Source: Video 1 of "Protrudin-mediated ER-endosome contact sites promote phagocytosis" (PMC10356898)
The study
The authors use RPE1 cells, an immortalised human retinal pigment epithelial line, to study phagocytosis of particles exposing phosphatidylserine (PS), a lipid displayed by dying cells. They ask whether Protrudin, a protein of the endoplasmic reticulum involved in endosome transport, has a role in it.

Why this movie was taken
It follows two late endosome/lysosome proteins live while a cell meets a bead. Cells transiently express mCherry-FYCO1 (magenta; FYCO1 is an endosomal adaptor for the microtubule motor Kinesin-1) and GFP-VAMP7 (green; VAMP7 is a transmembrane SNARE protein used in membrane fusion). Overlap looks white. Silica beads, 4 µm in diameter and coated with PS-containing liposomes, were added immediately before imaging; they carry no fluorescent label and no brightfield channel is shown. Both panels show the same close-up; on the right, coloured lines drawn by the authors track individual endosomes positive for both proteins. Clock in min:s, 00:00 to 07:25, about 5 s per frame. Scale bar 2 µm.

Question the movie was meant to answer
How do FYCO1 and VAMP7, and the vesicles carrying them, behave over time in a cell exposed to a PS-coated bead?

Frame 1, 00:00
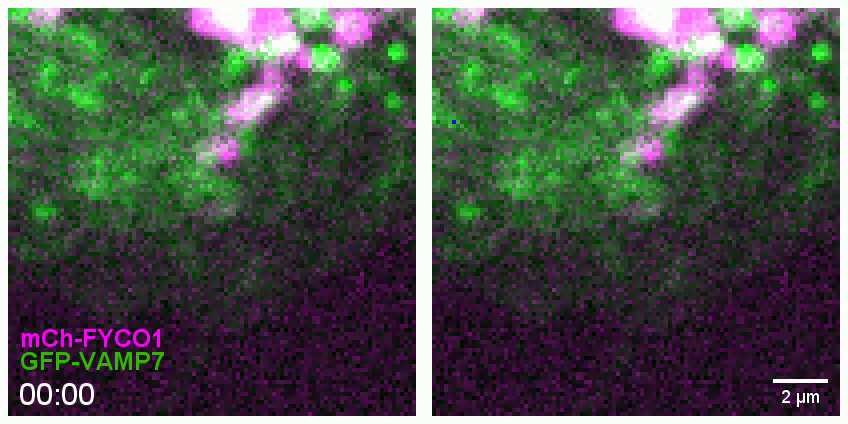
This RPE1 cell can engulf PS-coated beads much as its tissue counterparts clear dying material. In phagocytosis generally, receptors bind PS, actin drives a membrane cup around the particle, and internal vesicles can fuse at the cup to supply membrane. Late endosomes are one possible source: Rab7 and PI3P recruit FYCO1, which couples them to Kinesin-1 for transport toward microtubule plus ends, usually at the periphery, while VAMP7 in the vesicle membrane pairs with target SNAREs to drive fusion. Protrudin, at ER–endosome contacts, is known to hand Kinesin-1 to FYCO1. The movie tests whether vesicles carrying both proteins travel to a bead and what happens to each marker there.

At the start, most FYCO1 sits on a crowded cluster of late endosomes/lysosomes, much of it also VAMP7-positive. From this cluster, elongated double-positive carriers line up toward the weakly labelled cell margin, probably along a microtubule, although one frame cannot show direction. Other vesicles carry VAMP7 with little FYCO1, so the two pools overlap only partly; the fainter VAMP7 haze is probably small or out-of-focus membranes. Neither protein outlines a ring or cup of bead size, so the unlabelled bead cannot be placed and engagement is not yet evident.

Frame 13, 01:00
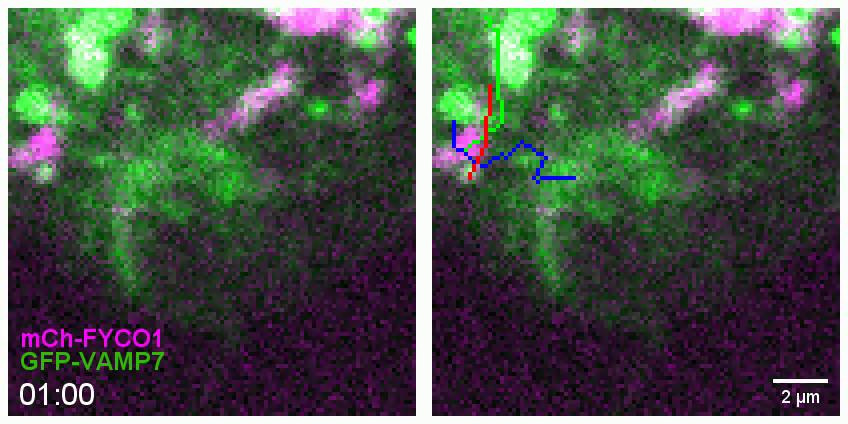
Late endosomes are now moving outward, and the first plausible site of bead contact has appeared. From about 00:15, large VAMP7-rich bodies enter from deeper in the cell. FYCO1 concentrates at their leading end, and by 01:00 a FYCO1-rich vesicle and a small double-positive one lie ahead of them. The latest tracks cover roughly 3 µm in 10 s, a speed that fits microtubule motors and probably Kinesin-1 loaded through FYCO1. The endosome tracked from the start takes a less direct route: with turns and pauses it gains about 5 µm in 60 s and ends within the forming VAMP7 arch. It is bright in VAMP7, but its FYCO1 barely rises above the cytoplasm.

Around it, diffuse VAMP7 gathers into a band by about 00:25, bends into an arch by 00:35 and sends a thin arm toward the margin from 00:40. The arch partly borders a darker area about 4 µm wide, so it is probably an early cup around the bead, though a membrane fold is possible. FYCO1 is faint there. The elongated carrier, now separate from the cluster, points toward the arch, but no fusion is visible.

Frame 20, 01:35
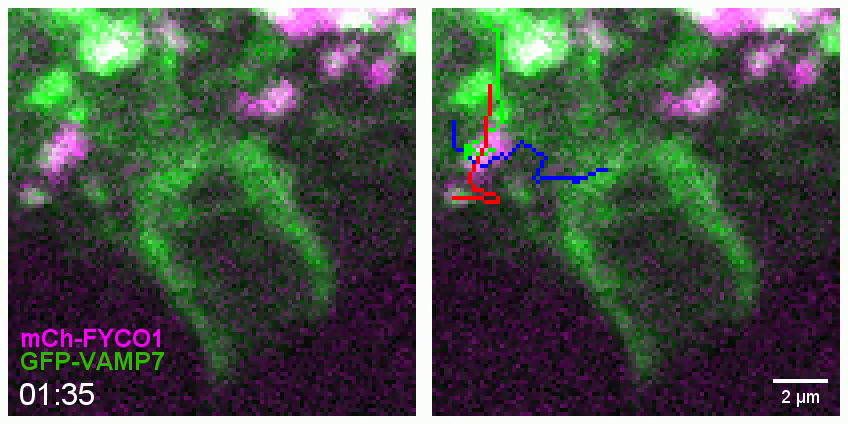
The cell is wrapping a target that is probably the bead. VAMP7 now lines a deep two-armed cup about 4–4.5 µm across, the width expected for the bead, which makes a simple fold less likely. Both arms lengthen fairly steadily, by nearly 4 µm in 35 s, while the base hardly advances. The cup is still open outward, with one arm longer. Actin probably pushes the rims, while VAMP7 vesicle fusion could add membrane; VAMP7 already in the plasma membrane would also outline the cup.

FYCO1 does not line the cup. The endosome tracked from the start stays on the cup's base, shifting only about 1 µm along it. A VAMP7-bright patch at its position at 01:25 largely blends into the wall by 01:35. That is consistent with docking or fusion, though one brief patch could also be a vesicle leaving focus. Transport is not uniformly cupward: another small tracked vesicle steps toward the cup, then backs away and stalls, and the elongated carrier shortens and separates into pieces, by fission or because overlapping vesicles part.

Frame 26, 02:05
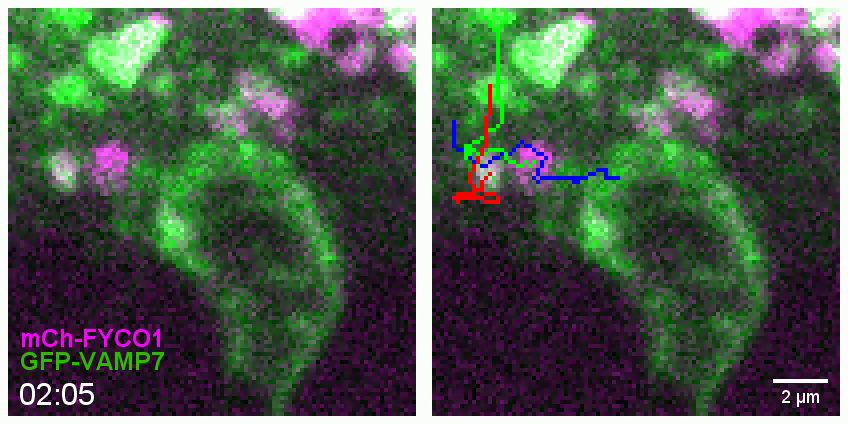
The cup is now closing. The shorter arm grows at least 4.5 µm by 02:00, overtaking its partner and curving inward until its tip leaves the view, while the other arm barely advances and fades near its tip. The mouth narrows from roughly 4 to 1.5 µm, but sealing cannot be judged from one plane. The cup is now at least 9.5 µm deep, more than twice the bead's diameter, so the arms probably overshoot a bead seated near the base and may trap fluid too.

From 01:50, a spot on the side wall brightens, chiefly in VAMP7 but with FYCO1 clearly above the wall around it. It could be an endosome docking or fusing; a fold of cup membrane alone would explain the FYCO1 less well. FYCO1 still does not line the cup; it stays on vesicles, as expected of a peripheral adaptor that can detach. Two double-positive endosomes sit just behind the base, and a FYCO1-rich one creeps about 1.7 µm cupward.

At the first endosome's tracked position, VAMP7 no longer stands out from the wall from about 01:40. Fusion would do this, but so would loss of focus, and the track only marks the site.

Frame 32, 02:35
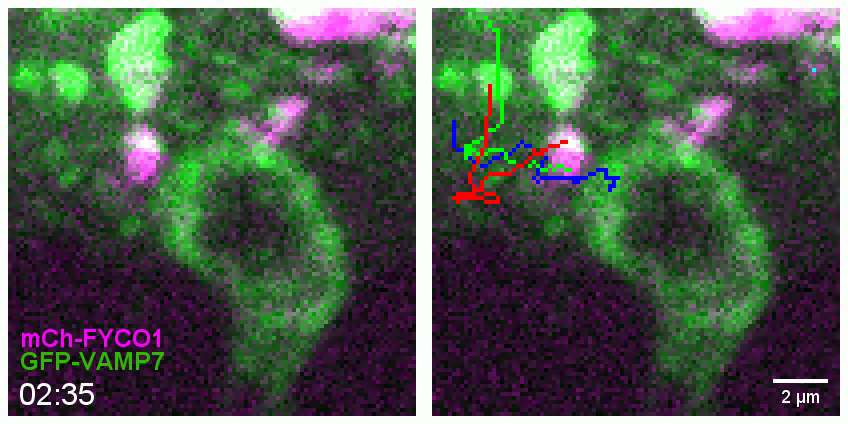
The cell is now tightening the cup around the bead. VAMP7-positive membrane fills in beyond the bead from 02:10, and by 02:35 the open cleft has become a rounded dark lumen about 3.5–4 µm across with a collapsed, VAMP7-positive tail. This fits bead-sized zippering plus the arms pressing together beyond it, supporting the earlier overshoot idea. One plane cannot prove that the phagosome has sealed. FYCO1 in the arms and tail reaches no more than the general cytoplasmic level.

Late endosomes gather at the base. The small double-positive endosome joins its FYCO1-rich neighbour by about 02:15; they then travel together, pausing before a final step toward the cup shoulder. Separate VAMP7 and FYCO1 zones suggest docking or partial fusion. A large VAMP7-rich body tapers toward this pair, while an elongated FYCO1-positive carrier touches the base.

The side-wall spot persists to 02:25, then spreads and dims in both markers, as expected if an endosome's membrane flattened into the wall and FYCO1 came off, though focus drift could mimic this. The first endosome's track creeps less than 1 µm along the wall. It marks no FYCO1 spot, but FYCO1 was never clear there, so this says nothing about FYCO1 loss.

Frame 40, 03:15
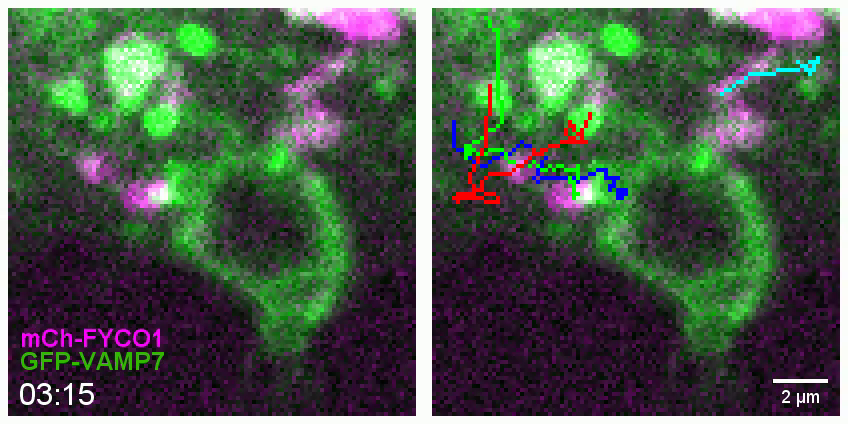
The phagosome is now consolidating: its lumen stays about 3.6 µm wide while the VAMP7-positive tail beyond it pulls back roughly 2 µm. The cell is probably retrieving surplus cup membrane after actin-driven extension ends, though sealing still cannot be confirmed.

Late endosomes keep arriving. The tracked pair at the shoulder stretches by 02:50 and separates by 02:55, so they had docked or only transiently joined. One, now a VAMP7-rich vesicle with a FYCO1 cap, backs off about 1 µm; part of the cap probably leaves as a FYCO1-rich vesicle at 03:00, which stops about 2 µm from the shoulder by 03:10 without docking. The other reaches the phagosome by 03:10, its double-positive part against the wall and its FYCO1-rich part behind. That fits docking before VAMP7-driven fusion, but it has not visibly merged.

A new endosome near the cluster jitters until 03:00, then runs about 2.5–3 µm phagosome-ward in 10 s, as expected when motors engage, probably Kinesin-1. The elongated carrier stretches to about 3.5 µm at 02:55, then compacts beside a persistent VAMP7-bright, FYCO1-poor spot on the base, possibly a docked vesicle. FYCO1 still does not line the phagosome.

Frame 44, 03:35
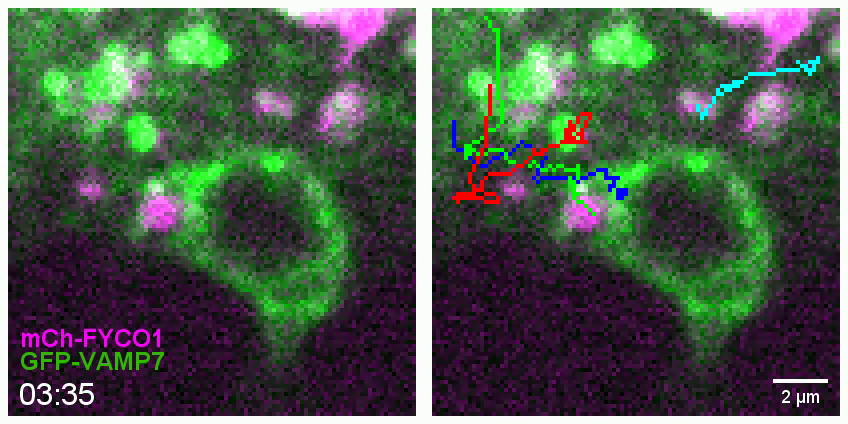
The phagosome's shoulder is gaining VAMP7 beside the docked late endosome, but the endosome is not clearly the source. The adjoining VAMP7 patch, already present at 03:15, roughly doubles by 03:25 and extends along the wall as a wedge poor in FYCO1. Over the same 10 s the docked endosome swivels while its double-positive part stays about the same size; that part dims only in the last frame, at 03:35. The wedge therefore grows before the endosome loses anything visible, which favours a separate VAMP7 vesicle or membrane folding there over transfer from this endosome. Rotation could hide part of it too. FYCO1 stays on a rounded vesicle beside the wall, at a steady level.

On the base, the persistent VAMP7 spot now lies within a more continuous wall, while the compacted carrier retreats about 1 µm. The latest tracked endosome was still joined to the FYCO1 cluster by a thin strand until 03:20. By 03:25 it is separate, then it moves about 1 µm closer. Motors may therefore have pulled out a tubule that broke. The VAMP7-rich vesicle that backed off earlier only jitters, as expected without sustained motor engagement.

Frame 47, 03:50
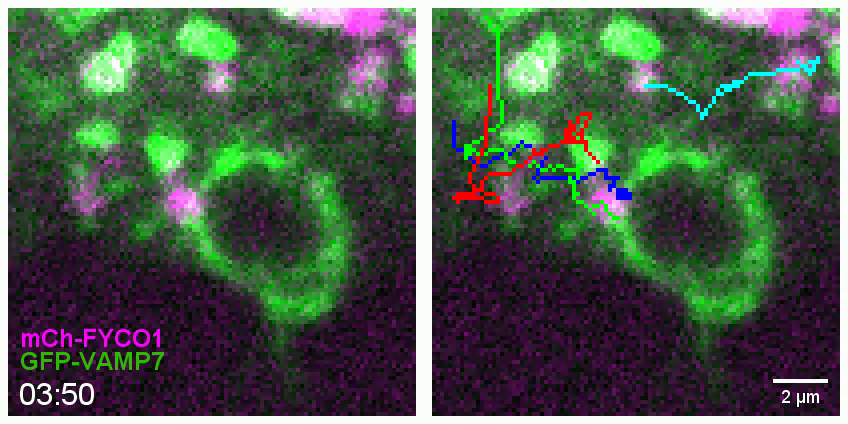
Late endosomes are now lining up end to end against the phagosome's shoulder, a tether-and-dock arrangement rather than completed fusion. The FYCO1-rich vesicle closes its remaining gap of about 1 µm, and by 03:45 it sits flush with the wall. A small double-positive zone at the contact could be a docking patch with early VAMP7 transfer, or simply optical overlap. Behind it, the VAMP7-rich vesicle that had only jittered moves about 1 µm back toward the phagosome between 03:40 and 03:45. Its FYCO1-bearing front bridges to the docked vesicle, as expected if motors re-engage, though tethering could also pull it in. The two still keep distinct compositions at 03:50.

FYCO1 still does not spread along the wall, and the VAMP7 wedge persists separately from the docked vesicle.

The endosome pulled from the cluster turns and runs about 2 µm sideways and deeper, stopping beside a large VAMP7-rich body. It ends no closer to the phagosome, so an endosome carrying FYCO1 need not take a direct route there. Beyond the bead, the tail thins to a faint thread, consistent with continued membrane retrieval.

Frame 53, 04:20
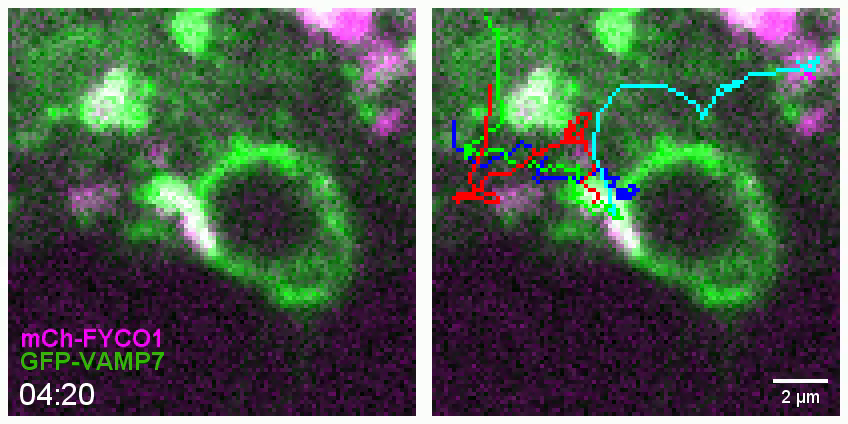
Several late endosomes have now converged on the phagosome's shoulder, where their membranes and FYCO1 mix into one flattened double-positive structure. The endosome that had detoured inward stretches at 03:55, turns, and runs about 5 µm in 15 s to reach the phagosome by 04:10, a sustained pace of about 0.3 µm/s that fits Kinesin-1. Its earlier sideways run was therefore only a detour.

It passes the VAMP7-rich vesicle at 04:05 and wedges against the wall by 04:10, with the docked FYCO1-rich vesicle still distinct beside it. By 04:15 that vesicle is only a FYCO1-rich fringe, and by 04:20 a double-positive strip about 2 µm long hugs the wall, the VAMP7-rich vesicle joined behind. Endosomes have probably fused with each other, with the phagosome, or both, though tightly packed vesicles would blur together too.

FYCO1 stays confined to this strip, so full merger with the wall is not shown. Beyond the bead, the faint tail has almost disappeared.

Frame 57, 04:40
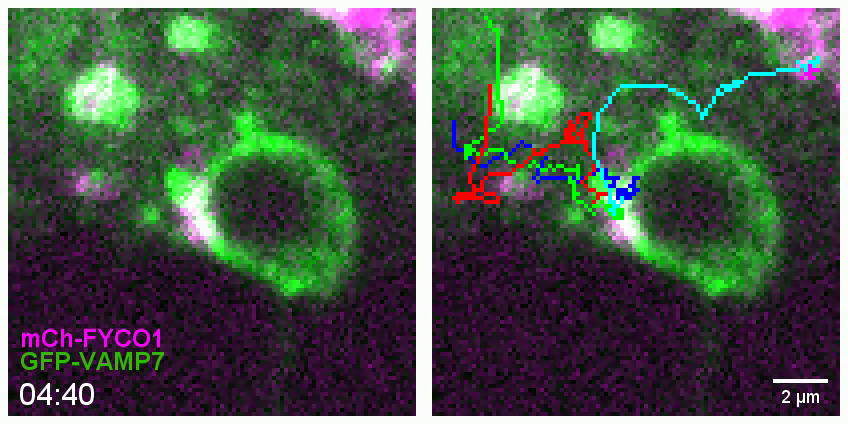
The late endosomes are settling into stable contact with the phagosome's shoulder, with docking or slow partial fusion continuing rather than new cargo arriving. The double-positive strip stays on the wall for all 20 s and its contact lengthens slightly, to about 2.3 µm. The VAMP7-rich vesicle behind it draws in by about 0.4 µm but keeps a narrow gap from the neighbouring wall at 04:40. FYCO1 still lies mostly on the patch's cytoplasmic side, while VAMP7 runs continuously into the wall at the strip's outer end. That fits VAMP7 passing into the phagosome while FYCO1 holds to endosomal membrane, but close apposition would look the same. The authors' tracks now only jitter here, as expected of tethered endosomes.

On the phagosome's inward-facing side, a VAMP7-positive, FYCO1-poor bump becomes a stalk about 1 µm long and persists from 04:25. It may be a docked vesicle or a tubule retrieving membrane. Deeper in the cell, the large double-positive body rounds up, while the lumen stays bead-sized.

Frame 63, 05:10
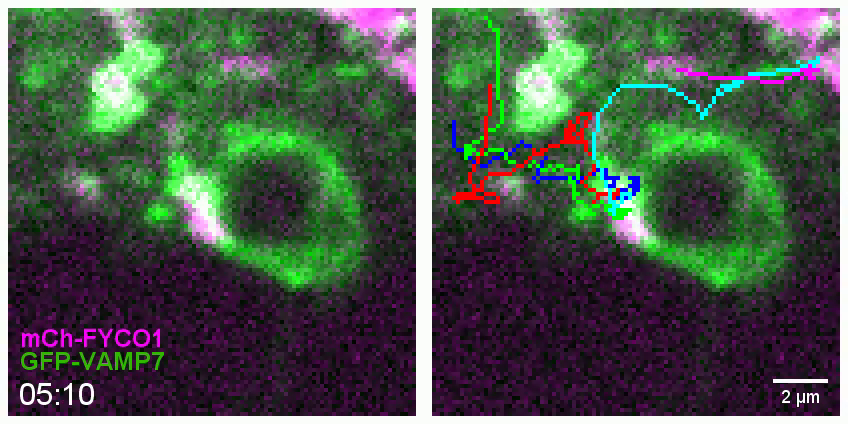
The cell is still sending late endosomes toward the phagosome, so the arrivals had only paused. A FYCO1-rich endosome with some VAMP7 stretches out of the cluster by 04:55 and is separate by 05:00. It then covers about 2.4 µm in 10 s, along nearly the same path as the endosome that made the earlier detour. The two probably used the same microtubule or bundle, with Kinesin-1 a likely motor, though this run goes sideways past the phagosome and does not yet head to it.

At the shoulder, the double-positive strip stays put and FYCO1 still does not spread along the wall, which favours lasting tethering or very slow merger over rapid full fusion. The VAMP7 stalk flattens by 04:50, reappears by 05:00 and spreads again by 05:10, so it behaves more like a flexible tubule or fold than a stably docked vesicle.

Deeper in the cell, the large double-positive body meets a VAMP7-rich one by 05:05, and they stay joined, either docked or starting to fuse.

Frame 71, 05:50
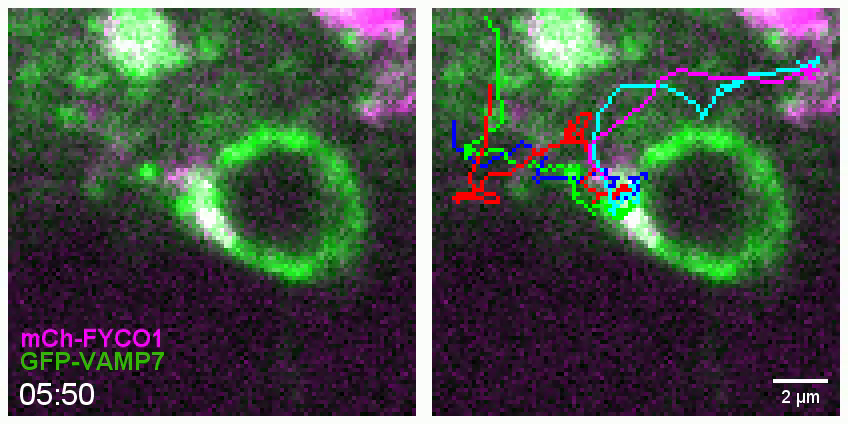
The cell delivers another late endosome to the same shoulder of the phagosome. The FYCO1-rich endosome that had run sideways from the cluster turns by about 05:20 and travels roughly 5 µm along a slightly different course. It moves more slowly than in its first run, about 0.14 against 0.24 µm/s, and touches the double-positive strip by 05:50. Repeated arrivals suggest a preferred microtubule route or tethering site there. FYCO1-bound Kinesin-1 is the likely motor, though brief engagement or opposing dynein could slow it. Contact alone does not show fusion.

Within the strip, VAMP7 and FYCO1 now overlap more evenly. VAMP7 runs unbroken into the adjoining inner wall from 05:25 to 05:40, but a gap reopens by 05:45, so the continuity need not mean fusion. FYCO1 still does not spread around the phagosome. The VAMP7 lining becomes sharper and more uniform, and the inward-facing fold disappears. The membrane may be tightening around the bead, though a focus change would look similar.

Deeper in the cell, the two joined bodies round into one compact double-positive body, which could be fusion or close overlap.

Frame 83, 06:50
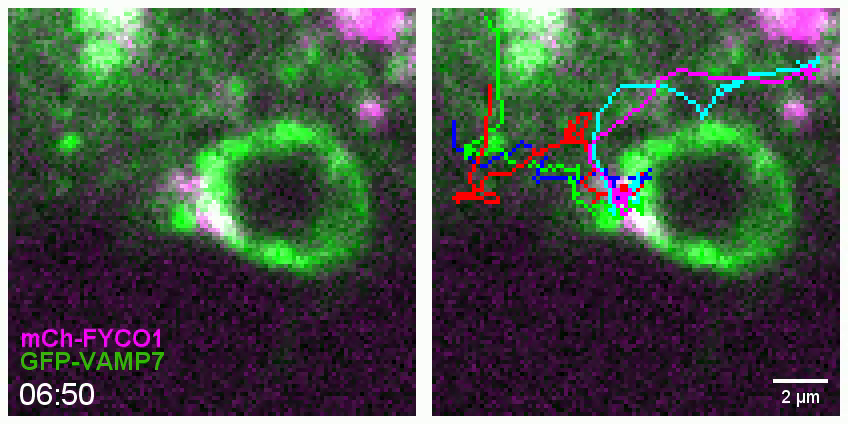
The late endosomes stay docked at the shoulder, where FYCO1 and VAMP7 partly sort into different places without proof of transfer. From about 06:10 the upper part of the strip carries less FYCO1 in the wall itself, and VAMP7-rich, FYCO1-poor wall partly fills the neighbouring gap by 06:45. FYCO1 is not lost from the site: its total there stays level, more of it lies on vesicles just outside the wall, and together the double-positive patch still spans about 2.5–3 µm. Partial fusion, with VAMP7 entering the phagosome membrane and FYCO1 held back, would fit. Vesicles swivelling out of line would fit as well, since this gap has closed and reopened before, and VAMP7 on the phagosome's far side does not rise.

A small VAMP7 vesicle reaches the cluster by 06:00 and stays distinct through 06:50, so contact need not bring rapid fusion. The authors' tracks only jitter there. The FYCO1-bearing vesicle that had lain a few µm from the shoulder since about 03:10 probably passes deeper by 06:15 without docking. Near the FYCO1 cluster, a newly separate endosome stays almost still, probably without sustained motor engagement. The deep compact body resolves into VAMP7-rich and double-positive parts by 06:40, so its members had probably not fused.

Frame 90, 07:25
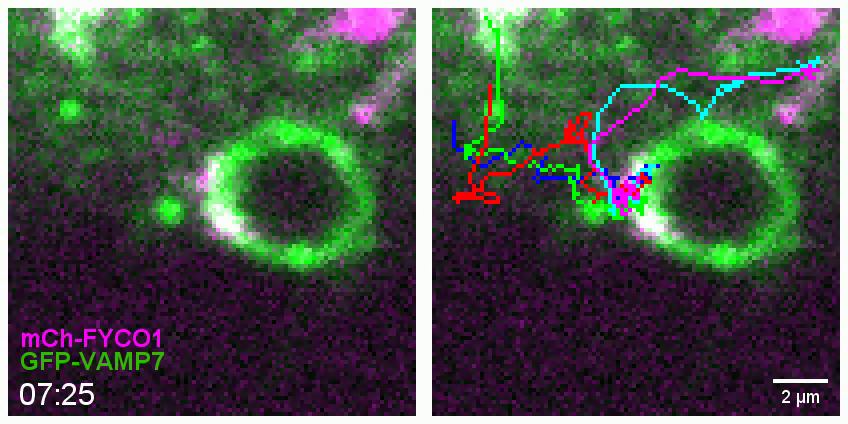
The phagosome's shoulder is still receiving late endosomes as the movie ends. A faint FYCO1-bearing endosome travels roughly 3 µm through the cytoplasm, fastest at 06:55–07:00, and reaches the FYCO1-positive vesicles outside the wall by 07:15. These flatten against the wall by 07:25. The double-positive patch keeps its length of nearly 3 µm and total FYCO1 there hardly changes, so the new arrival adds little and the patch is lasting rather than dispersing. That favours tethering or very slow merger over rapid fusion.

The small VAMP7 vesicle instead backs off under 1 µm by 07:00 and stays apart, so its contact was reversible. Near the FYCO1 cluster, the nearly still endosome gains a FYCO1-positive strand about 2–3 µm long by 07:25, perhaps a motor-pulled tubule or a second carrier behind it.

Overall, endosomes carrying VAMP7, most with clear FYCO1, converge on one side of a bead-sized phagosome. VAMP7 surrounds the lumen, brightest at the shoulder and on the inward-facing side, while FYCO1 stays local. This fits Kinesin-1 delivery and VAMP7-driven fusion without proving either.

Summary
In phagocytosis, a cell wraps a membrane cup around its target and can add membrane from internal vesicles. FYCO1 links late endosomes to Kinesin-1 for outward transport, and VAMP7 can drive their fusion. At 00:00 neither protein outlined a bead. VAMP7 formed a band by about 00:25 and an arch by 00:35, became a two-armed cup by 01:35 and reached at least 9.5 µm deep at 02:05. By 02:35 it had narrowed around a rounded lumen about 3.6 µm wide, and the surplus tail beyond it retracted until about 04:20. FYCO1 never lined the cup or phagosome; in the arms it stayed at the cytoplasmic level, and it concentrated on endosomes.

VAMP7-positive endosomes, most with clear FYCO1, approached in runs broken by pauses, turns and reversals. The first was on the forming cup by about 01:00, a double-positive spot sat on the side wall from 01:50 to 02:25, and later endosomes touched the wall at about 03:10, 04:10 and 05:50. From 04:20 they formed a flattened double-positive patch on one shoulder, 2–3 µm long, which lasted to 07:25. VAMP7 by then formed a continuous ring, about two thirds as bright opposite the shoulder as on the inward-facing side.

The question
Partly answered. All five author-tracked endosomes end at one shoulder of the phagosome (tracks at 02:05, 03:50, 05:10 and 07:25), so such vesicles do travel to it and stay, although the first shows almost no FYCO1. The markers then differ: VAMP7 surrounds the lumen, while FYCO1 remains local (05:10, 07:25). That fits delivery followed by VAMP7-driven fusion, but fusion is not shown. FYCO1 at the shoulder does not fall, VAMP7 on the far side does not rise after about 03:05, and docking or overlap in one plane could look the same. The tracked endosomes were selected; an untracked FYCO1-bearing vesicle lay a few µm away from 03:10 to 05:40 without docking. The bead is inferred from the dark lumen, and one cell without a control cannot show that the bead causes this traffic. Kinesin-1 and Protrudin were not tested.

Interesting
1. VAMP7 outlines the cup before most tracked endosomes arrive, and on the inward-facing wall it brightens by about a third from 03:15 to 04:05, before the double-positive patch forms, then levels off. Early VAMP7 may come from plasma membrane or FYCO1-poor vesicles; VAMP7-positive late endocytic compartments are one known source of membrane for phagocytosis (PMC12273632). The order is clear here; the source is a guess. Test: pH-sensitive VAMP7 to time exocytosis, with and without FYCO1.

2. Two endosomes leave the FYCO1 cluster just under two minutes apart on similar paths and reach the same shoulder, where FYCO1 persists for about three minutes. A shared microtubule and a tethering site, perhaps at ER contact, could explain this. Confidence in the similar path is good, in its cause low. Test: image microtubules and ER in 3D, then depolymerise microtubules.

3. The cup overshoots to more than twice the bead's diameter, then its tail withdraws. Extension may continue beyond the bead, with surplus membrane retrieved later. Confidence is moderate, since the bead is unseen and focus may drift. Test: labelled beads with actin, plasma-membrane and fluid markers in 3D.

